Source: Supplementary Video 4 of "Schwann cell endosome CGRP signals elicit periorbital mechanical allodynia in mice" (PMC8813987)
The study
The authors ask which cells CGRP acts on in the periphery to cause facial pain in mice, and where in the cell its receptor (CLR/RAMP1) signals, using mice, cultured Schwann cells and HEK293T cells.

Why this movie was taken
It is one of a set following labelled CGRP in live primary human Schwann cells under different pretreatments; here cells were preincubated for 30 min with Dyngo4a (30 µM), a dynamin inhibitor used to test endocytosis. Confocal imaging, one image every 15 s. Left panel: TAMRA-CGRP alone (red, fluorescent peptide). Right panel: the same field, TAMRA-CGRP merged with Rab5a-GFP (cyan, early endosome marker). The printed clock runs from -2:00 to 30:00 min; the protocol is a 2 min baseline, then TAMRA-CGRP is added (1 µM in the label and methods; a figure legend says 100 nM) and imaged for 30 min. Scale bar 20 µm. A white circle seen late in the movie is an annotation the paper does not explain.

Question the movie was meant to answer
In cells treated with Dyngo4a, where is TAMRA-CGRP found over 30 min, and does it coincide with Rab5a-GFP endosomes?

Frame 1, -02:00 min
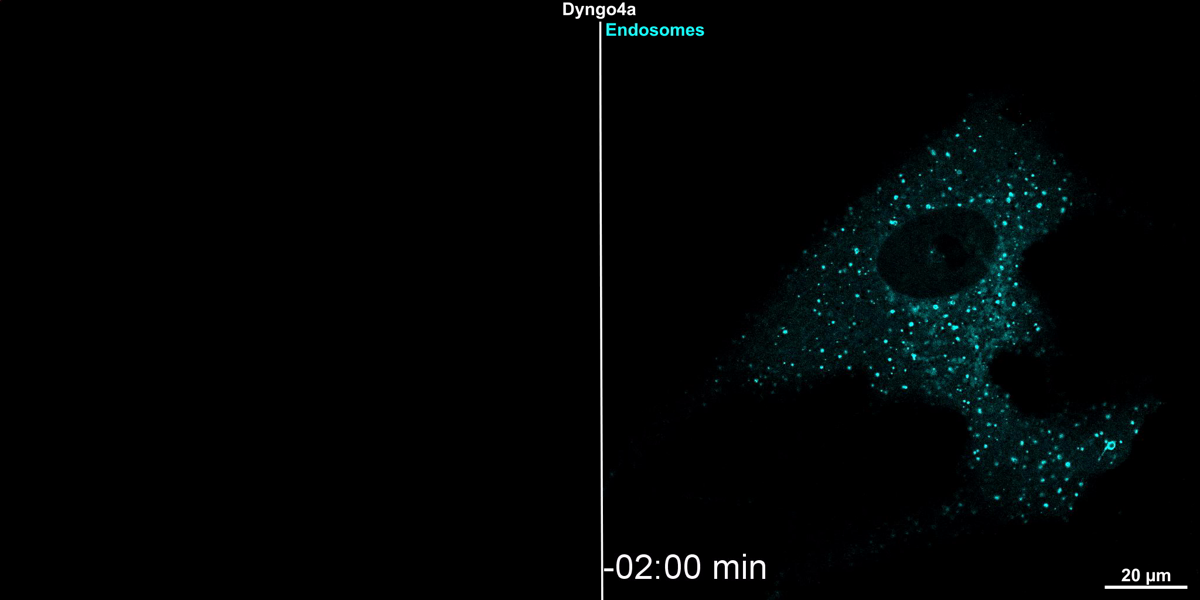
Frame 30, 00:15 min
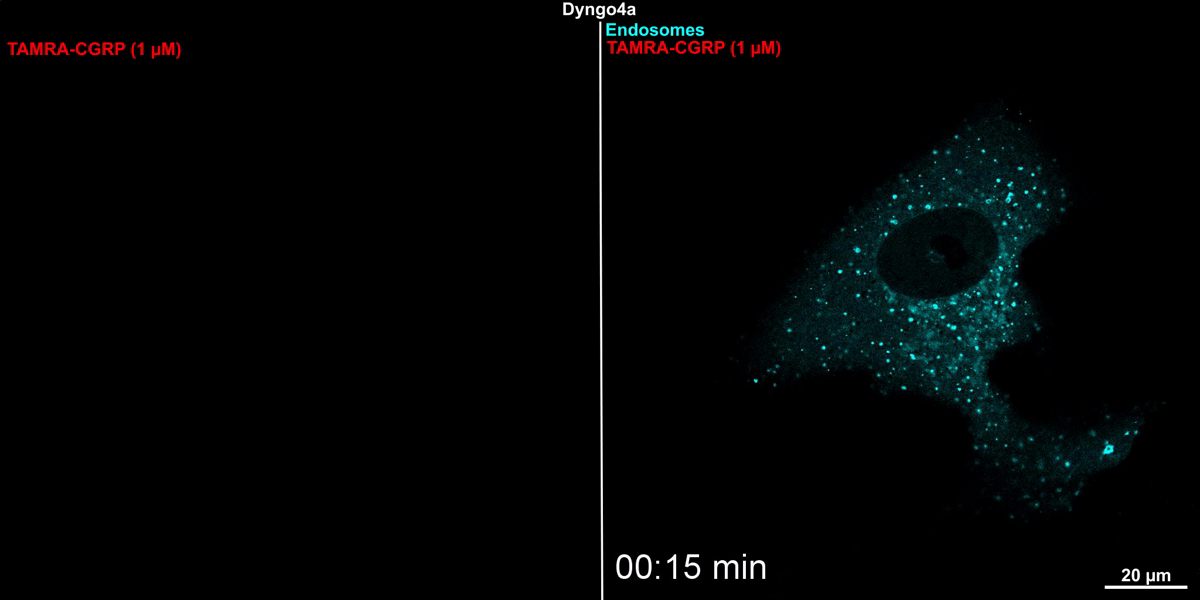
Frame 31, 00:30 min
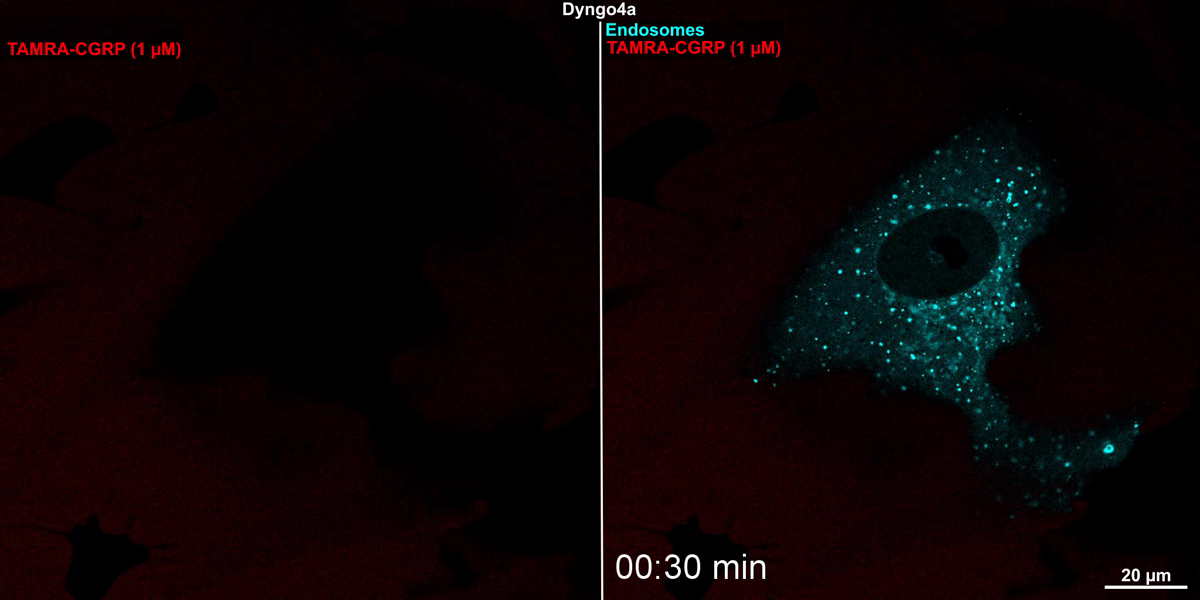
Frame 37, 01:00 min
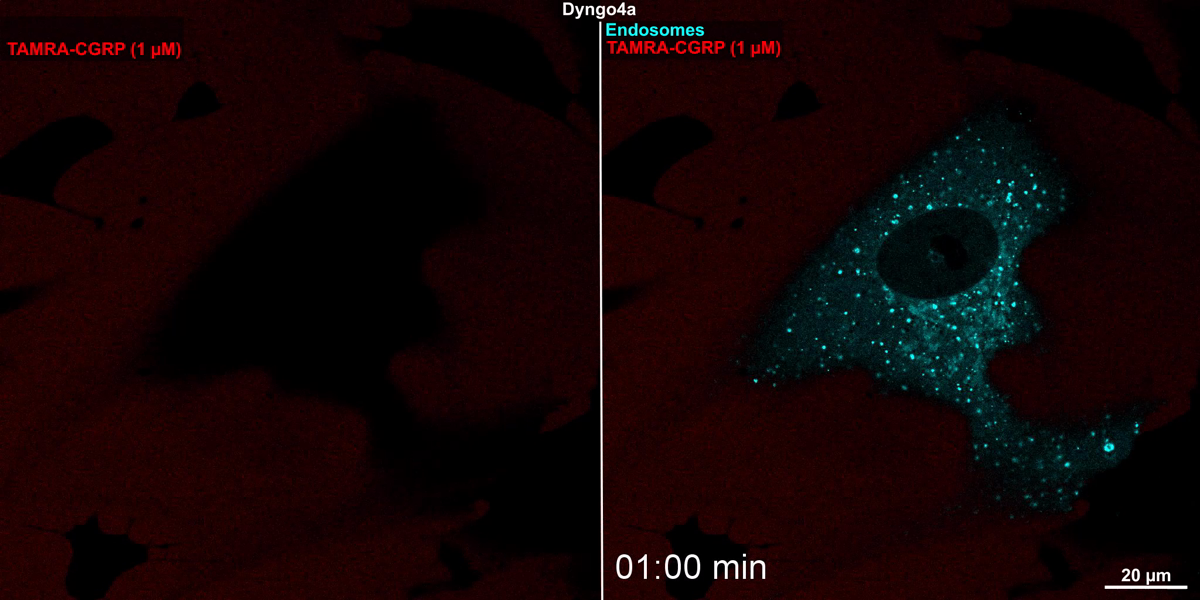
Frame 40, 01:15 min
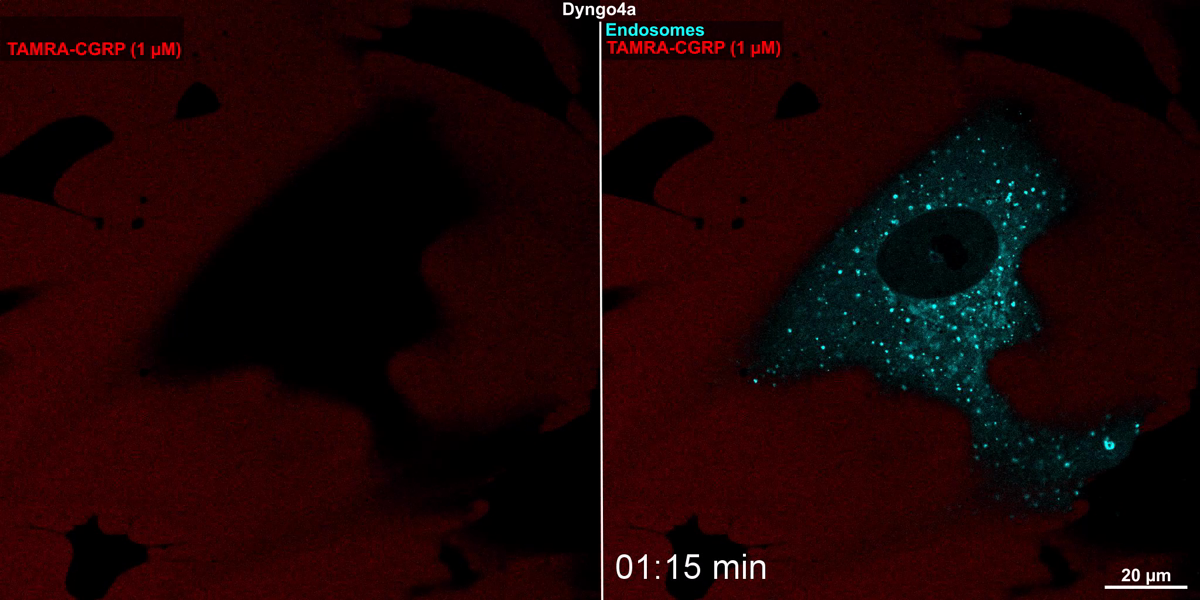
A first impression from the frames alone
One large endosome extends and retracts tubules without visible fission, starting before peptide. Seen: the ring sends out a thin tubule in baseline that shortens by about 0:15, then bears a short, thicker arm that swings round, lengthens to about 7:00, shows a terminal bulb at 7:15-7:30, shortens, and is drawn in by about 26:00. No detached carrier is seen. Established: dynamin inhibition by dynasore prevents fission of early-endosome tubules in HeLa cells (PMC3091875). Inference: Dyngo4a may act on endosomal recycling as well as at the plasma membrane, so changes in endosomal CGRP signalling need not come only from blocked entry. CGRP did not start it, and no peptide is seen in it.

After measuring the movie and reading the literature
Endosome's swinging arm also seen without drug
In one drug-treated human Schwann cell, one large endosome carries a thin tube before peptide is added and later a short swinging arm that is drawn in; one endosome in an untreated cell shows a similar swinging arm, so the movie cannot show that the drug stopped membrane from pinching off.

The test this claim needs, matched counts of tubule release and retraction with and without Dyngo4a in fast z-stacks, cannot be run: there is one endosome in one treated cell, one plane, one image per 15 s, and no inactive-analogue movie.

The first reader saw a large Rab5a endosome put out and draw back tubules without releasing a carrier, and proposed that Dyngo4a may stall membrane fission inside the cell as well as at its surface.

Much of the description holds. Before peptide, a thin tubule projects from the ring, its tip 4.9-6.2 µm from the centre; it shortens to 3.5 µm by frame 29 and is not seen from frame 32. Later a thick arm swings round the ring, is longest near 7:15, bears a necked bulb in two images, and is drawn in by about frame 347. No red signal enters the ring, and the tubule precedes the peptide.

Two parts are weaker. The tubule vanishes while the lobe's puncta fall from 75 to 28, so retraction, loss of focus and release between images cannot be told apart. And the arm is probably not that tubule: a separate round endosome touches the ring's upper-left edge from the start, and the arm appears there at frame 41, whereas the tubule left from the lower-left. The punctum dims at frames 32-35, so this link is inferred.

In vehicle, one ring carries a lobe that moves round it until none is left, over about five minutes and with no clear in-plane release (frames 65 to about 140). I first read this as absorption. The signal test weakens that: ring plus lobe falls from about 1.4% to 1.1% of the cell's bright signal, so release or loss out of plane remains possible, while in the Dyngo4a cell the share is about 2.9% before and 2.5-2.9% after. Swinging of an attached lobe thus does not need the drug; its fate may or may not differ. A vehicle tubule also breaks into puncta (frames 212-221), and in Pitstop 2 a tubule lengthens and shortens. Automatic tubule counts failed their control.

The paper plots only peptide uptake; Fig. 4 and the supplementary legends do not treat endosome shape. Block of early-endosome tubule fission by dynasore is published, as is docking and fusion of Rab5 vesicles without drug.

I conclude that this is probably ordinary early-endosome behaviour (about 0.6). A drug effect on fission is plausible from earlier work but untested here.

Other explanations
1. Dyngo4a blocks fission, so tubule or bulb is drawn back (first reader): about 0.15. For: dynasore did this to transferrin tubules in HeLa (PMC3091875); the arm's signal share is kept here but falls in the vehicle ring; a vehicle tubule breaks into puncta. Against: one event on each side, unmatched; vehicle shows no in-plane release from its ring either; 15 s single-plane sampling cannot score fission.
2. Baseline tubule lost by focus, lobe thinning or release between images: about 0.4, for its disappearance only. For: lobe puncta 75 to 28. Against: in-plane length shortens from the tip, as real retraction would.
3. Arm and baseline tubule are one structure that moved: about 0.15. Against: different site and width.
4. Peptide-triggered: excluded for the tubule, which precedes addition; no red in the ring.
5. Compression or splice artefact: unlikely, shapes persist over many independent images.

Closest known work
Nearest, PMC3091875 (opened): HeLa, dynasore; transferrin tubules form on early endosomes but fission is not seen, and restarts on washout; 2 s frames, controls. Same: dynamin inhibition and early-endosome tubules. Differs: drug, cell, cargo label, many endosomes. Left as new: only that one Rab5a ring with a tubule is seen in a Dyngo4a-treated human Schwann cell.
PMC9359993 (passages): GFP-Rab5 vesicles dock, kiss-and-run and fuse with sorting endosomes in worm and mammalian cells without drug; closest to the arm, but contacts last seconds and two colours are used.
PMC4138991 (passages): 30 µM Dyngo-4a leaves elongated tubular bulk endosomes in neurons by EM; a plasma-membrane-derived compartment.
PMC8469281 (passages): dynamin inhibitors alter early-endosome and recycling organisation in virus-infected fibroblasts.
PMC5179261 (passages): tubule formation and fission as a general recycling step.
PMC4396812, PMC13336769 (abstract openings only): dynamin-independent effects of dynasore and Dyngo-4a.

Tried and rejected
Counting elongated objects was swamped by perinuclear clumps. The thin-ridge count hit the known baseline tubule in only 1 image, so it fails its positive control; its totals (Dyngo4a 120, vehicle 10, Pitstop 2 305) are not used, though taken at face value Dyngo4a exceeds vehicle, which would run against my reading. The ray-length tracker often jumps after frame 98, so arm length uses the blob axis. The count of large objects with a hole at five times (Dyngo4a 1-4, vehicle 0-5, Pitstop 2 1-2) shows rings in all three but did not score lobes. The signal test went partly against a vehicle absorption that I had first read by eye. Checks failed on memory or coding errors.

